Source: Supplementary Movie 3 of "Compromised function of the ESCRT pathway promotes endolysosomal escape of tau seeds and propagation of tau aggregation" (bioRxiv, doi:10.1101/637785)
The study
The authors add aggregated tau protein (fibrils, or "seeds") to HEK293T-based cells, and use CRISPRi gene knockdown and imaging to look for cellular pathways that affect how the seeds make the cell's own tau aggregate.

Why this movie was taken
It is a short, fast live recording of where added fibrils are in the cells. Going by the text and methods, red is Alexa Fluor 555-labelled tau fibrils, green is an endogenous late endosome/lysosome protein tagged with split mNeonGreen, and blue is Hoechst (nuclei). The green protein is LAMP1 or Rab7a; the caption does not say which. No gene knockdown is stated for this movie. The methods describe imaging about 22 h after fibrils were added, by spinning-disk confocal with a 63x objective. Single panel, 100 frames, about 2.4 s apart; the printed clock runs from 0 to 237.6 s. Scale bar 20 µm.

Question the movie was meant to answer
Where are the fibrils relative to the green-marked compartments, and how do both behave over about 4 min?

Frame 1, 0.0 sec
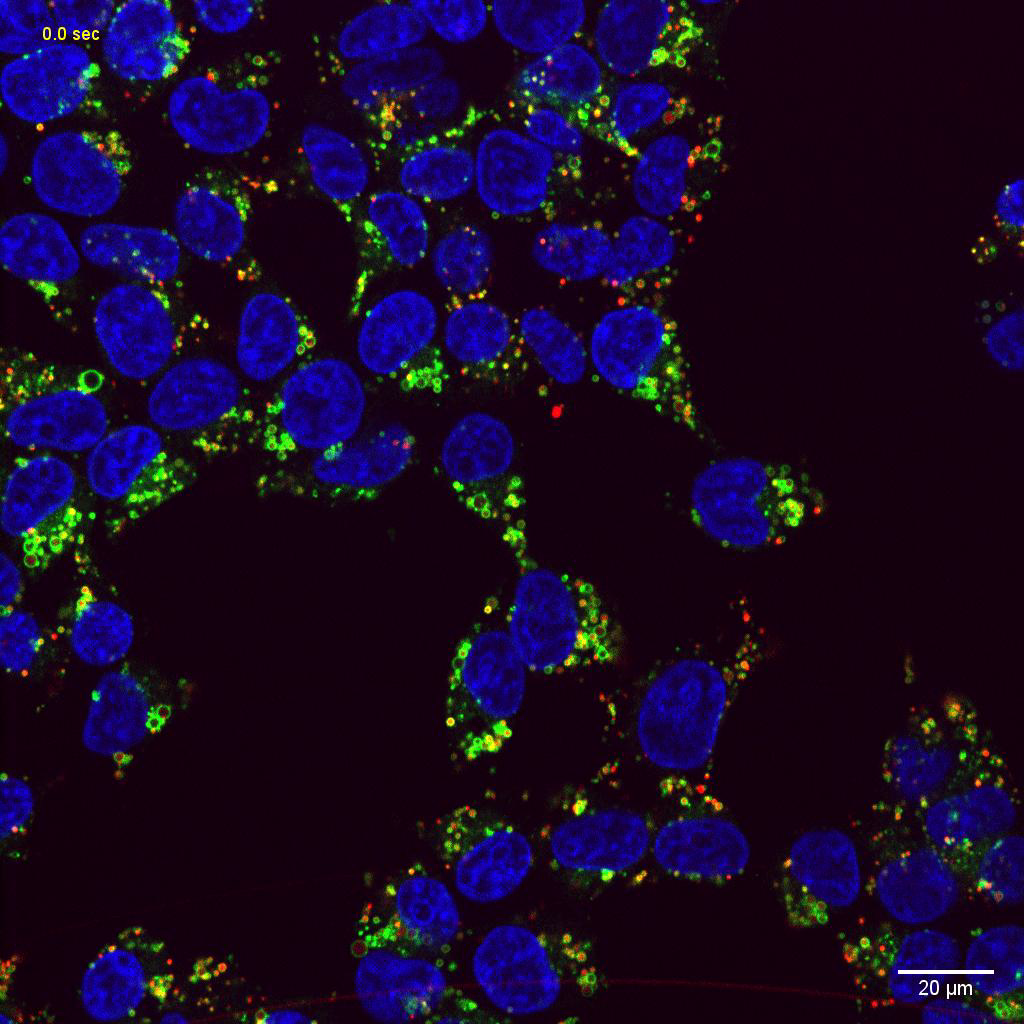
These HEK293T-derived cells have probably been taking up added tau fibrils for about 22 h. In other work, HEK293T cells bind tau fibrils through heparan sulfate proteoglycans and internalise them by macropinocytosis [PMC13671035]. Early endosomes then mature into Rab7-bearing late endosomes and fuse with LAMP1-rich, acidic lysosomes, where hydrolases attack the cargo. Cytosolic tau lies across the limiting membrane, so a fibril must cross a membrane to template it, for instance by escaping damaged endosomes [PMC5818177]. This movie can show where fibrils reside and how their carriers move; it carries no reporter of tau aggregation or membrane rupture.

At the start, the cells hold most of their fibril signal in perinuclear puncta, nearly all overlapping, beside or enclosed by the tagged late endosome/lysosome protein. That protein outlines rings around the larger vesicles, as expected for a limiting-membrane protein, whether LAMP1 or Rab7a. Some rings hold fibril signal in the lumen, while others look empty, so loading is uneven. A small minority of fibril puncta lack the marker: these could be in earlier endosomes, at the surface or in the cytosol. One bright, marker-poor clump sits at the edge of a cell-free gap, about 5-6 µm from the nearest nucleus, so it could be in that cell's thin margin, on its surface or outside it. The compartments cluster to one side of many nuclei, consistent with dynein-driven gathering near the centrosome. The nuclei look interphase and intact, without obvious widespread death.

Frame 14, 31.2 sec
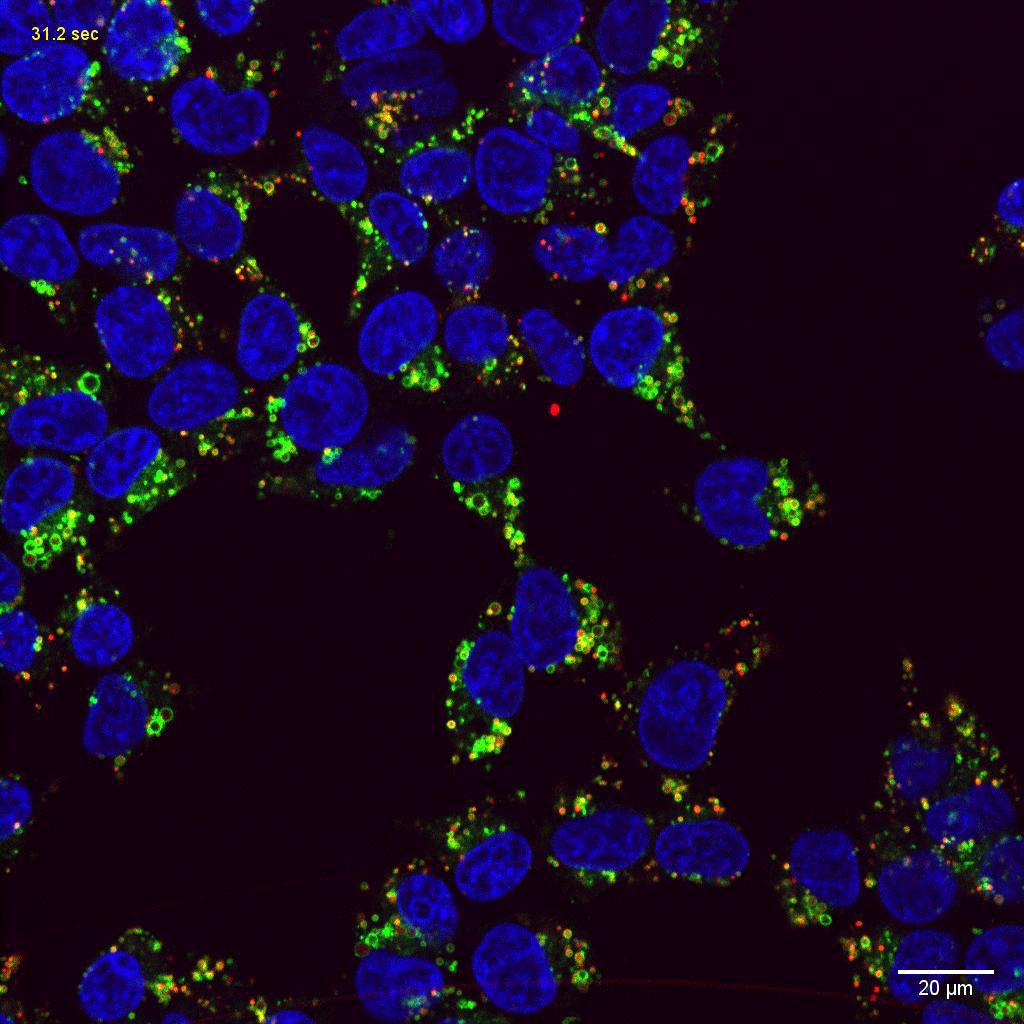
The cells keep their late endosomes and lysosomes in two mobility states while the overall fibril distribution stays the same. The large marker-ringed vesicles beside the nuclei hold their positions over 31 s to within about 1 µm, including the roughly 4-5 µm one at the left edge, whose lumen holds no detectable fibril. They are probably restrained by size, crowding and balanced motor pulling. Smaller carriers reorganise much faster. In the narrow process bordering the gap in the upper cell group, a tight line of marked vesicles loosens into separate puncta, and fibril-bearing puncta redistribute along the large cell's peripheral extension. This fits microtubule transport by dynein and kinesin, though small vesicles cannot be followed individually with certainty.

Fibril signal stays punctate and largely marker-associated, with no visible dispersal into cytosol, although sparse escaped seeds could be too dim to see. Fibril puncta overlying one flattened nucleus fade from view, more likely by leaving the focal plane than by degradation this quickly. The bright clump at the gap edge makes a brief excursion of about 1.6 µm toward the nearest nucleus at 22-24 s and returns by about 26 s, so it is held loosely rather than stuck down.

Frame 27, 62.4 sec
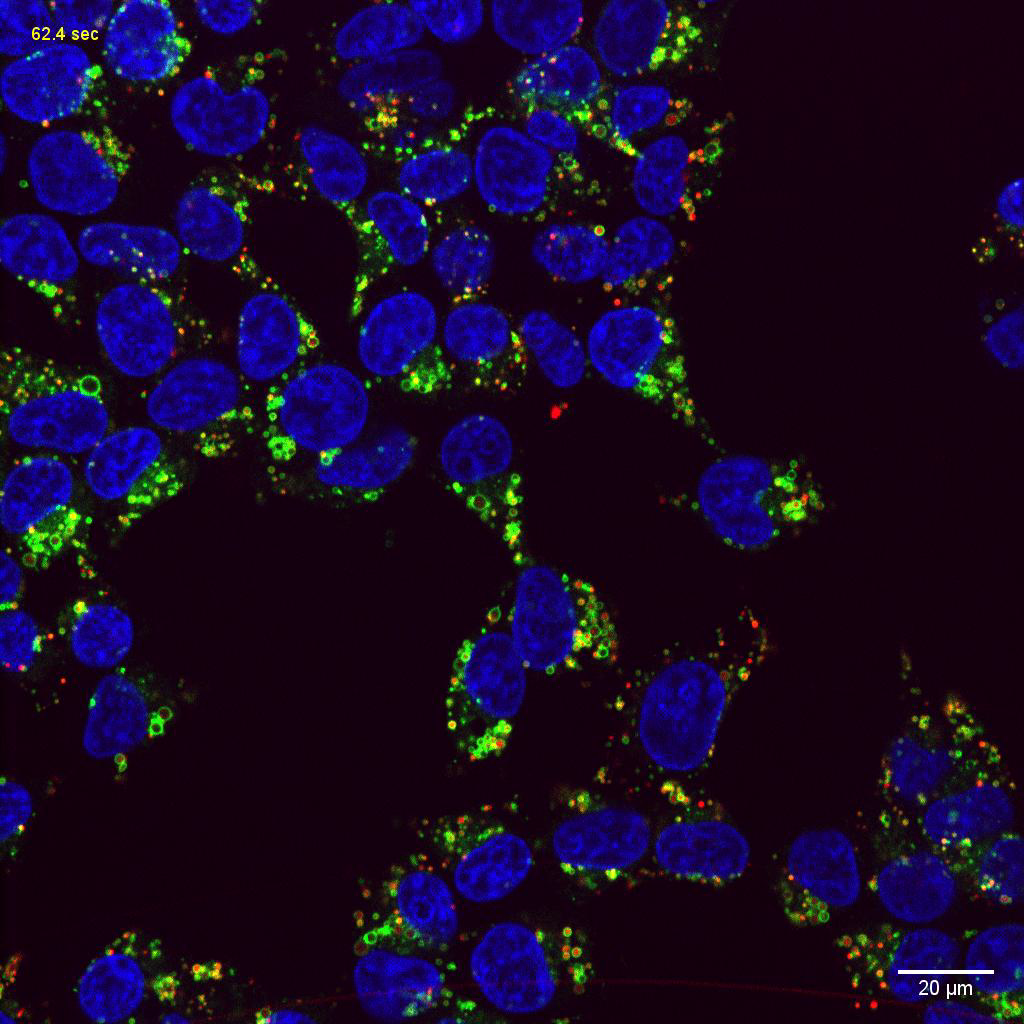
The cells keep rearranging their small fibril carriers while the large marker-ringed vesicles stay beside their nuclei, so the two mobility states persist into the second half-minute. In the narrow process bordering the gap, marked vesicles that had separated draw back into a tight line near the tip. Across the same gap, a compact fibril-bearing group strings out. Such local reshuffling without net drift probably reflects short, opposing dynein and kinesin runs along microtubules, although vesicles passing through focus could contribute. In the isolated cell with an indented nucleus, the perinuclear cluster keeps its spread, while fibril puncta become visible on the opposite flank, strung out from the nucleus as if along a thin projection. Its nucleus creeps less than 1 µm toward the cluster.

Fibrils remain largely marker-associated, with no visible emptying of rings into cytosol. The clump at the gap edge wobbles by less than 1 µm. It looks irregular at the end because a smaller fibril punctum comes up against it, not because the clump itself has opened out. Separate fibril carriers therefore move close to it, which makes a location in or on a thin edge of the neighbouring cell more plausible.

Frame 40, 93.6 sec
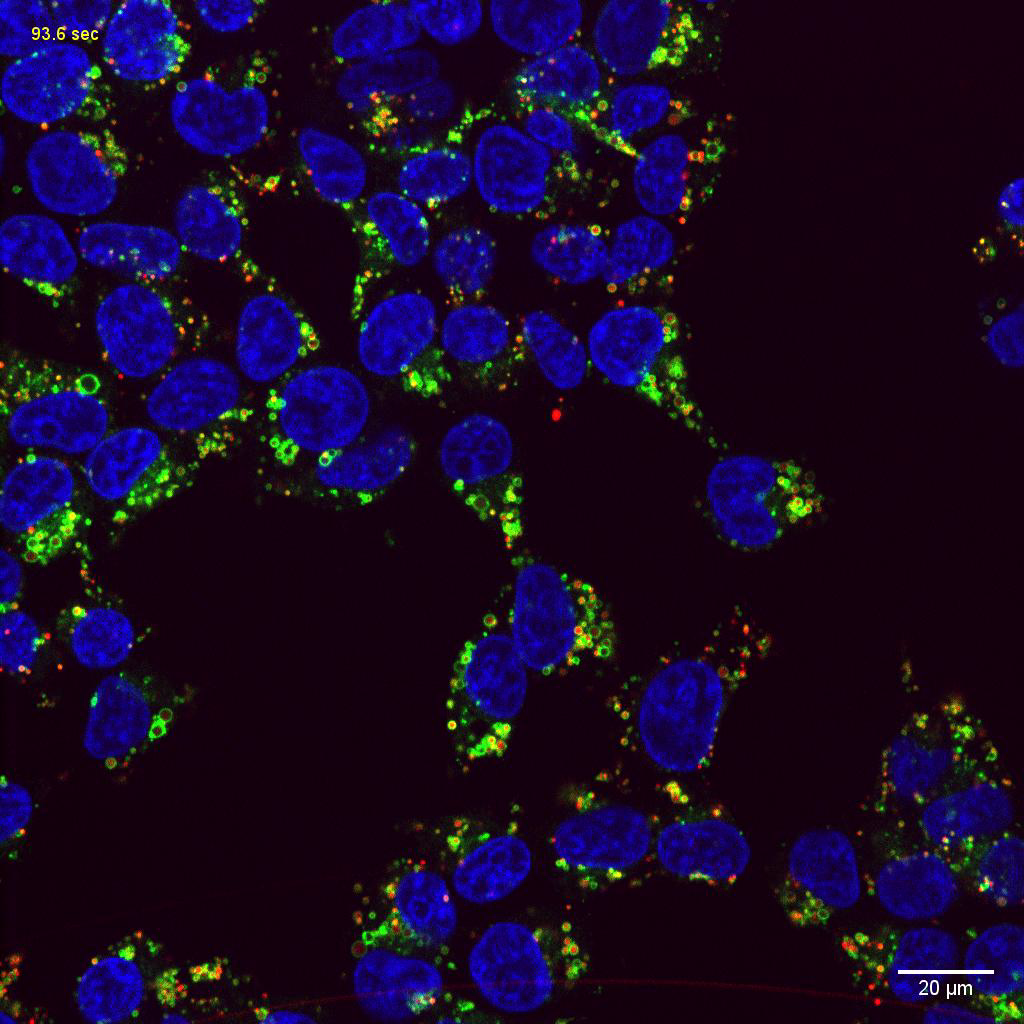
The isolated cell with the indented nucleus moves its nucleus toward its perinuclear late endosome/lysosome cluster. The nucleus travels about 1.2 µm, its fastest shift so far, while the cluster moves less than half as far, so the two close up. The nuclear outline becomes about 6-7% smaller, but the cleft facing the cluster keeps nearly the same depth. Cytoskeletal pulling around a centrosome in the cleft could do this, although the centrosome is unlabelled and a nucleus tilting or rounding could shrink its section too. Most fibril puncta on the opposite flank disappear from view, so their earlier appearance was transient, not lasting dispersal.

Elsewhere, carriers keep reversing their local arrangements. The line near the tip of the process bordering the gap loosens again. In the large cell's extension, fibril puncta that lay along its outer edge draw toward the nucleus, shortening their spread along the extension by roughly a quarter, consistent with short bidirectional motor runs. The larger rings persist beside their nuclei, some still enclosing fibril signal, so I see no gross emptying or lysosomal collapse. The clump at the gap edge is compact again and has not travelled, with small fibril puncta still moving between it and the nucleus.

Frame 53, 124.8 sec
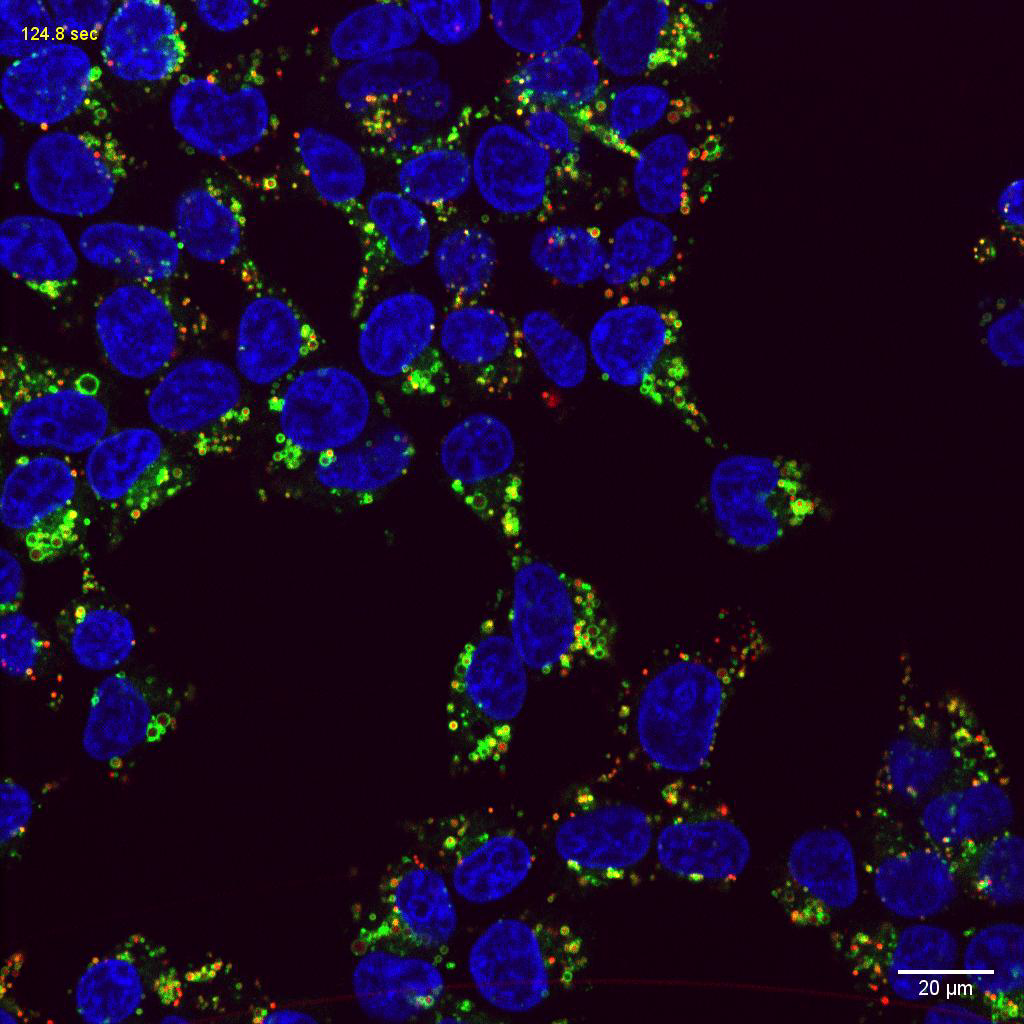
The fibril clump at the gap edge makes its largest displacement so far, moving about 2-2.5 µm toward the neighbouring nucleus between roughly 103 and 110 s. Marker-bearing specks lie against it during the step, and it then holds near the new position until about 120 s. A step followed by a pause suits a tether slackening, a pull by a thin process of the adjacent cell, or transport within that cell's margin. Fluid motion is also possible, and nothing shows uptake. By 122-125 s the clump dims and blurs, as it would on leaving the focal plane, so the change is not break-up or degradation. A small separate fibril punctum now sits beside it.

Inside the cells, small carriers keep reversing their arrangement. Marked vesicles in the process bordering the gap realign into a line, while fibril puncta in the large cell's extension remain scattered. The isolated cell's nucleus keeps creeping toward its cluster, now about 0.5 µm in this half-minute, with its cleft essentially unchanged. Larger rings stay beside their nuclei, and fibrils remain punctate and largely marker-associated, consistent with retention in late endosomes and lysosomes.

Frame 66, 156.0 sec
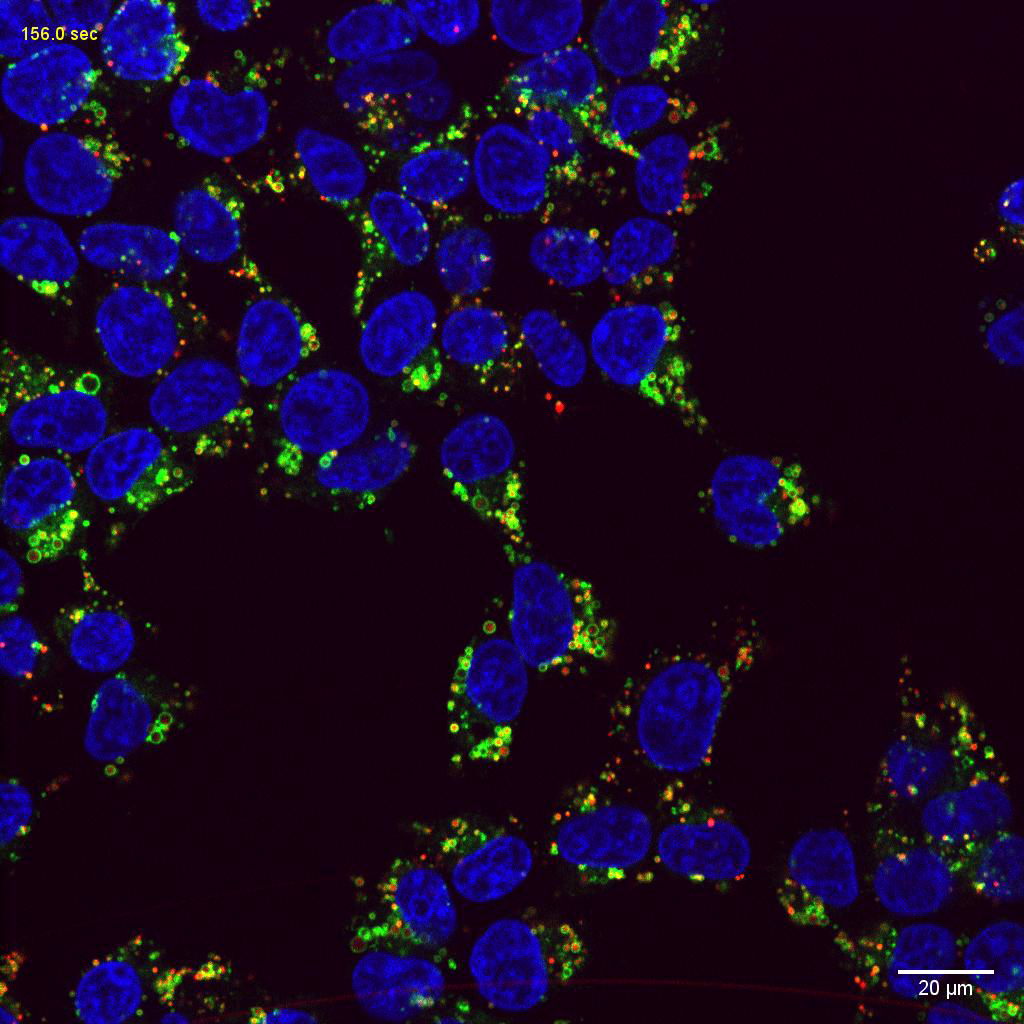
The cells keep shuffling small marked carriers over a few micrometres, again without net export or collection. In the process below the nucleus bordering the large central gap, a compact vesicle group loosens into beads. In the large cell's extension, scattered fibril puncta gather into a tighter group. Opposite changes at the same time argue against a cell-wide shift in transport direction and fit locally competing dynein and kinesin. A marker-ringed vesicle about 2-3 µm across, with fibril signal, becomes distinct beside the two touching nuclei by about 134 s and stays to the end of this interval. A similar loaded ring was visible there earlier, so it more likely returned to focus than formed by fusion; no merging is visible.

The clump at the gap edge comes back into focus and becomes compact. It drops back to its former position only for an instant at 134 s, then jumps toward the nucleus again and fluctuates there, ending about 1 µm closer than at the start. Between about 146 and 156 s a small marker-bearing punctum lies against it, and the separate fibril punctum stays alongside. Such contacts fit a clump in or on a thin cell margin. The isolated cell's nuclear cleft deepens slightly, from about 2.7 to 3.1 µm. Larger rings still hold fibrils, without visible leakage.

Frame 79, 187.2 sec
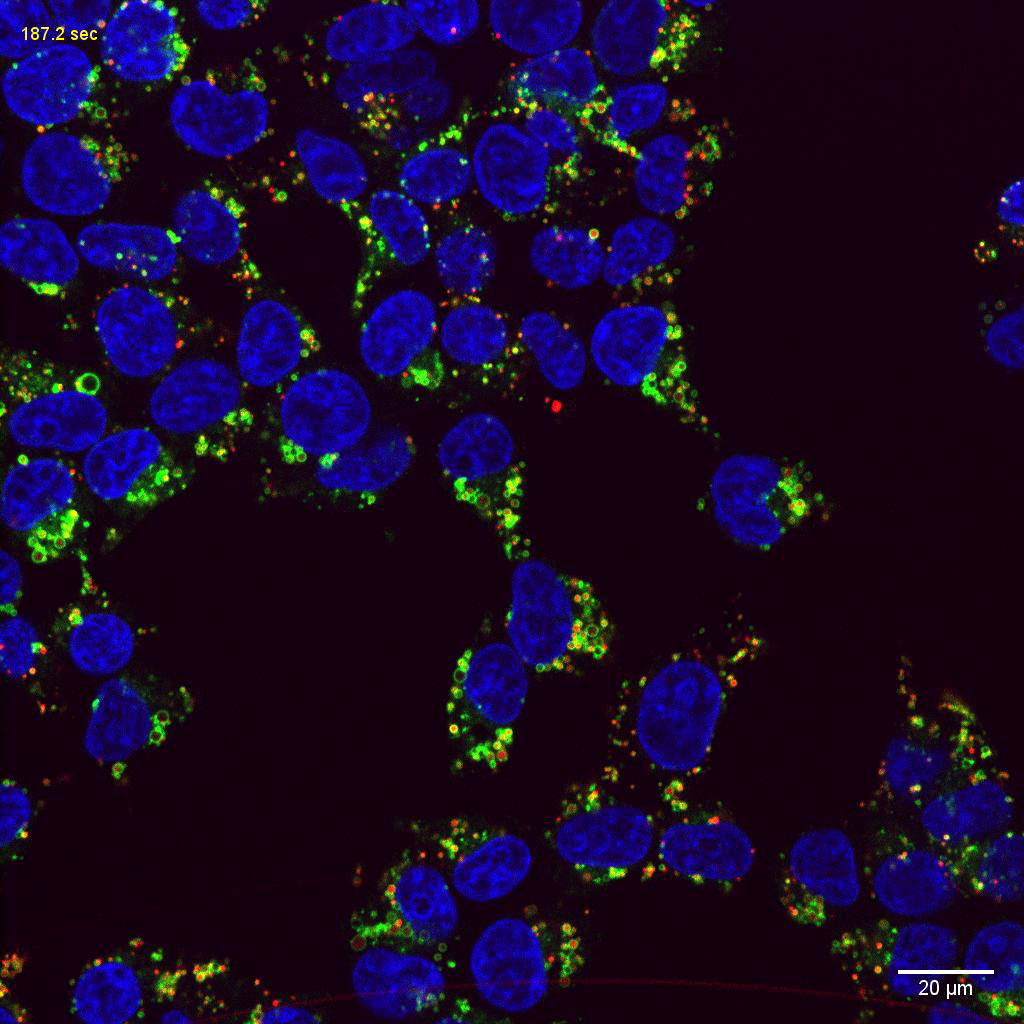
The cells disperse some of their local fibril-carrier groups while leaving the large perinuclear late endosomes and lysosomes in place. In the thin cytoplasm bridging the upper margin of the small gap in the upper group, a compact knot of fibril-bearing, marker-positive vesicles begins loosening by about 166 s. It then spreads into separate puncta and a small ring over several micrometres. The large cell's gathered fibril puncta likewise string out again along its extension. Both changes fit carriers separating onto different microtubule runs, although focus shifts could hide some members. Separation of a cluster is not fibril release: the signal stays in discrete puncta, with no cytosolic haze.

The fibril-containing ring beside the two touching nuclei stays visible until about 173 s and then fades. Its coming and going supports passage through focus; rupture would be an unsupported reading. The 4-5 µm ring at the left edge remains intact. The clump at the gap edge swings about 2 µm sideways around 163 s and comes back by about 175 s, to within roughly 1 µm of where it began the movie, with the small marker-poor punctum still beside it. It is flexibly held, and its earlier shift toward the nucleus has largely been undone.

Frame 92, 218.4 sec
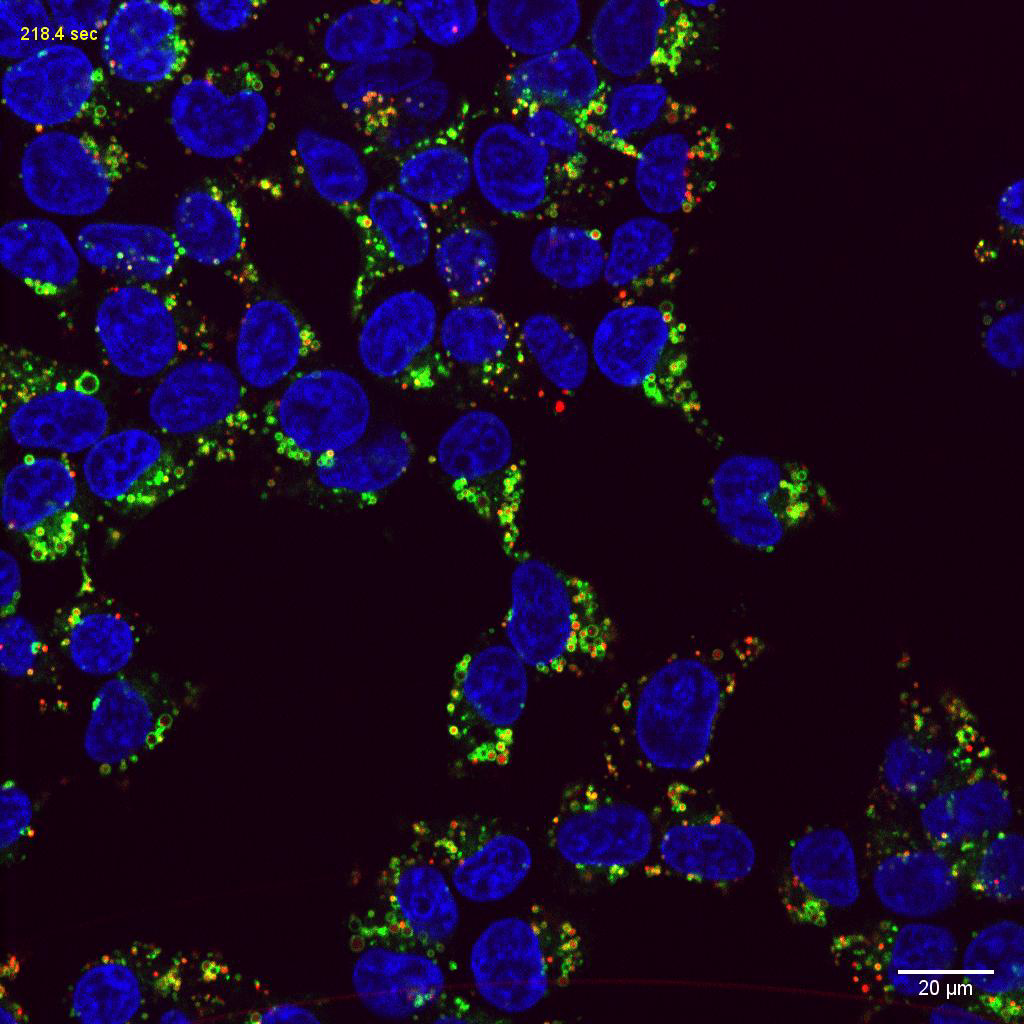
The cells regroup some carriers that had dispersed. In the cytoplasm bridging the upper gap, fibril-bearing, marker-positive vesicles gather back into a compact group by about 209 s. The large cell's strung-out puncta instead separate into one group at the tip of its extension and another beside the nucleus. Transient motor runs and crowding explain such changes better than fusion, though vesicles crossing the focal plane may contribute.

A cluster of marker-ringed vesicles beneath the round nucleus at the central gap opens into a row along its underside. The larger compartments are therefore not fixed: they can slide past one another while staying perinuclear. At the edge of the nucleus of the cell with the tapering process, a blurred marked vesicle sharpens by about 218 s into a ring nearly 3 µm across, with little fibril in its lumen, against a smaller, fibril-filled ring. It was already there as a faint disc, so it probably rose into focus. The 4-5 µm ring persists.

The marker-poor fibril punctum beside the clump at the gap edge draws away toward the nucleus, from about 2 to 5 µm off, by about 209 s; its compartment is unresolved. Fibrils elsewhere stay punctate and mostly marker-associated, with no visible leakage, although membrane damage was not tested.

